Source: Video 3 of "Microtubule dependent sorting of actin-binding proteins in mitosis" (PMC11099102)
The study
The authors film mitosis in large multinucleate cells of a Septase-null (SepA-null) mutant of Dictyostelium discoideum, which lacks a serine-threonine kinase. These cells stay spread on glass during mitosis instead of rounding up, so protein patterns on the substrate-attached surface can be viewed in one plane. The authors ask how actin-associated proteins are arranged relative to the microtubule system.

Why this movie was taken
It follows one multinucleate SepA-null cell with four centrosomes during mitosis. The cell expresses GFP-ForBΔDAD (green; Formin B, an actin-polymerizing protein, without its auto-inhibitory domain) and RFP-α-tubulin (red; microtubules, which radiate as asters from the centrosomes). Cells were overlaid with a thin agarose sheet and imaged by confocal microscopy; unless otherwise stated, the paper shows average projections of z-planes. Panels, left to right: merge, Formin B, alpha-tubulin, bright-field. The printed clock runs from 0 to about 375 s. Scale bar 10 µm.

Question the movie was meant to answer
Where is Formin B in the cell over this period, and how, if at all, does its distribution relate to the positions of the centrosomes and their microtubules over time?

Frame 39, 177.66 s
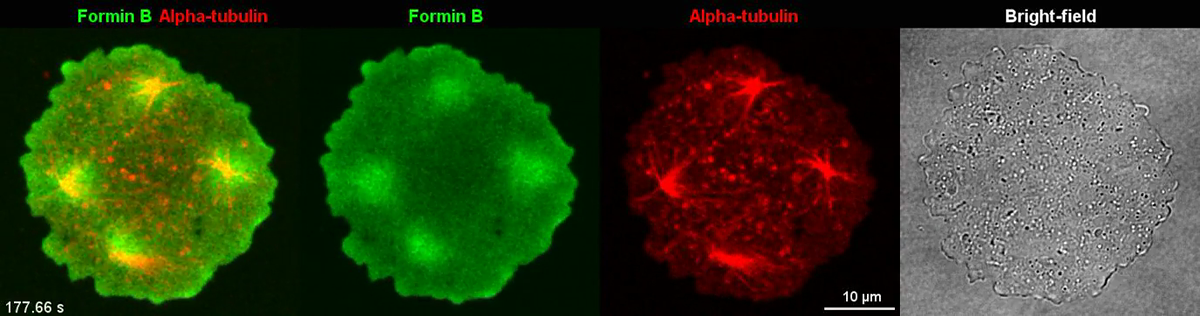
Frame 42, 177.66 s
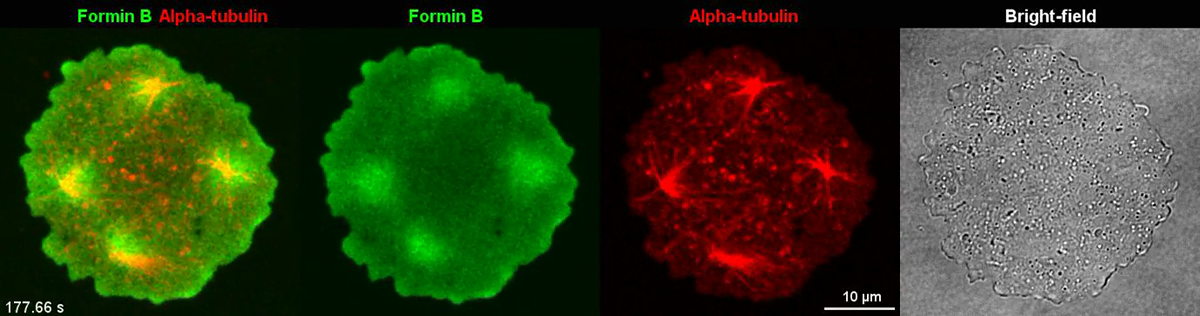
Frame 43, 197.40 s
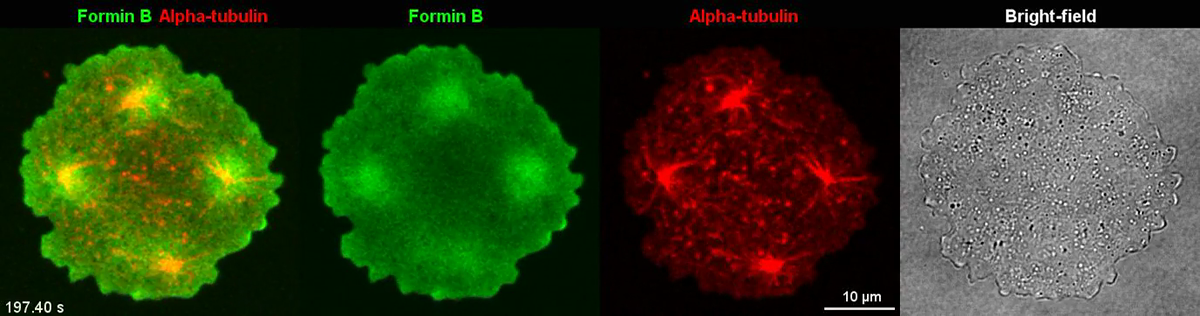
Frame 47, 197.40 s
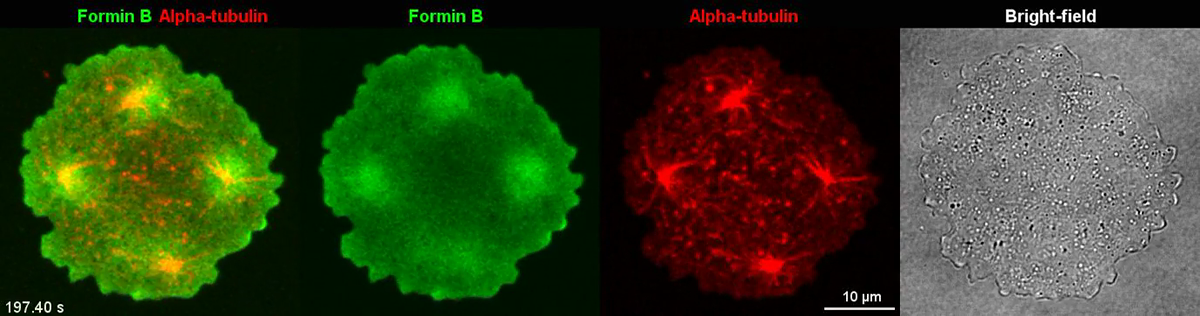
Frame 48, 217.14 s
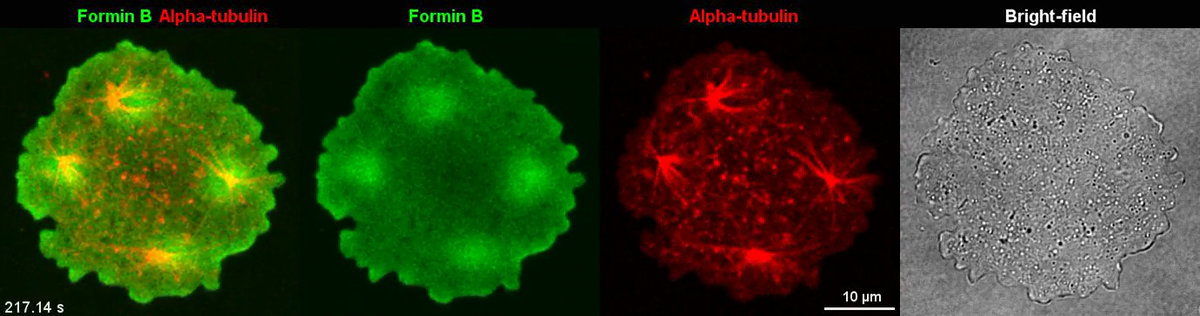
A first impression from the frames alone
Formin B domain dissolves and reassembles twice as its centrosome alternates between running and slowing. Seen: the compact patch at 178 s becomes a haze after a run of about 5 µm (197 s), condenses when the centrosome slows (217 s), spreads after another run of about 5 µm (237 s) and condenses again (257 s). Each re-formed patch lies 2-3 µm behind, near a recent centrosome position. Across the movie, domains lie closer on average to where the centrosome was 20 s earlier than to where it is now. Inference: Formin B is reversibly recruited by a short-range cue read with a delay of about one sampling interval, so the cortex keeps a brief memory of centrosome position. Rigid sliding of a patch doesn't explain the loss of compactness. Rapid lateral spreading and regathering isn't excluded.

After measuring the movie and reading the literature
Formin patch twice blurs as its centrosome runs
In one giant dividing amoeba, the patch of the actin-building protein Formin B under one centrosome twice faded to a haze when the centrosome moved about 5 µm between images, then partly sharpened near where it had recently been; most other fast moves did not do this so clearly.

The tests that would decide the mechanism, fast single-plane imaging and photoactivation, do not exist here. The claim rests on two events under one centrosome in one cell, sampled every 20 s.

Those two events are real. Formin B forms a patch on the glass-attached cortex around each centrosome. At 178 s the bottom patch is compact. After a 4.9 µm step its peak contrast falls from 98 to 51 and its half-maximum area nearly doubles. When the centrosome slows, the peak returns to 73. A 5.3 µm step takes it to 48, and a pause brings it to 70. Smoothing, threshold, focus and overall brightness do not explain this. The first haze keeps about 85% of the excess signal, so 'dissolves' is too strong there.

It is not a rule. The 4.5 µm step just before left the same patch sharp. Of 13 fast steps in the four asters, 5 weakened the patch clearly, against 1 of 63 slow ones. Shuffling within asters gives p = 0.001, but p = 0.04 without the two flagged events and p = 0.08 without the bottom aster. Video S1 adds one similar event and no significant trend.

The lag is firmer. The patch's movement reflects the previous centrosome step about twice as strongly as the present one, in 4 of 4 asters. Allowing a lag improves the image fit in 8 of 8 asters across two cells. In Video S1, however, the plain distances show none. A patch that binds and decays over about 20 s fits only marginally better than one that follows late (0.770 against 0.755). It predicts many dips in contrast, but fails in the left aster and at 158-178 s.

The likeliest cause is reversible holding of Formin B by a cue around the centrosome, with a residence of some 10-20 s. This is inference. A separate 'memory' of the cortex is not needed. Part of the lag may come from scanning: Formin B sits at the glass and centrosomes higher, and stack timing is not given. Lateral spreading and brief loss of aster contact also remain open.

The source paper already reports that Formin B follows the moving centrosomes, infers continuous signals, and plots both sets of positions for this recording. Its earlier companion saw cortexillin-poor zones shift with asters. What I did not find in print is the blurring and partial refilling, and a number for the lag.

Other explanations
1. Scan timing (about 0.2 as main cause; likely contributor). Images average z-planes 0.15 µm apart and no stack timing is given. Formin B is mostly at the glass and centrosomes higher, so they may be recorded seconds apart. A quarter-frame delay plus memory fits as well (0.776). It would shift a patch but does not readily explain a halved peak. Not testable here.
2. Lateral spreading and regathering on the membrane (about 0.1). First event keeps 85% of its excess; TIRF shows mobile small patches. Second event loses 21%. Not excluded.
3. Aster briefly losing contact with the glass (about 0.1). Tubulin near the centrosome drops about 14% and 13% at 197 and 237 s. Not excluded.
4. Rigid carrying of one patch with delay. Its overall fit is nearly as good, but it predicts neither the peak falls nor the doubled area.
5. Noise, focus, display. Rejected for 197 s; 237 s is less clean because two other asters dip.

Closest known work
PMC11099102 (opened): nearest; same cell. Same: ForB follows moving centrosomes under continuous signals, positions plotted. New here: loss and partial return of compactness (2 events) and a size for the lag.
PMC9016623 (opened, passages): same mutant; cortexillin-depleted zones changed position with moving asters. Opposite sign, no lag or blurring in the passages read.
PMC7349700 (opened, keyword passages): fused cells; no lagging patch in the passages returned.
PMC2851664 (abstract only): actin waves recover from bleaching in under 10 s; not Formin B in mitosis.
PMC7401816 (abstract only): dynein removes polar cortical myosin II in C. elegans; different system.

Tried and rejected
Fading, focus or clipping as cause of the 197 s dip. 'Every run dissolves the patch': rejected, 8 of 13 fast steps give no drop below 0.8. One of six drops came with a step of only 1.1 µm (left aster, 237 s). Step against detrended peak: rho -0.14, p = 0.21. Step against peak change: rho -0.27, p = 0.018; against area change rho 0.05, none, so widening is not general. Step against detrended mass is weakly positive (rho 0.24, p = 0.035), which speaks against general loss of bound protein in runs, though the measuring window grows with the step. Without the bottom aster the fast-step effect is p = 0.08. Raw distance lag in Video S1: none. Memory against delay: undecided by fit. No published exchange rate for Formin B in mitosis found in ten searches.

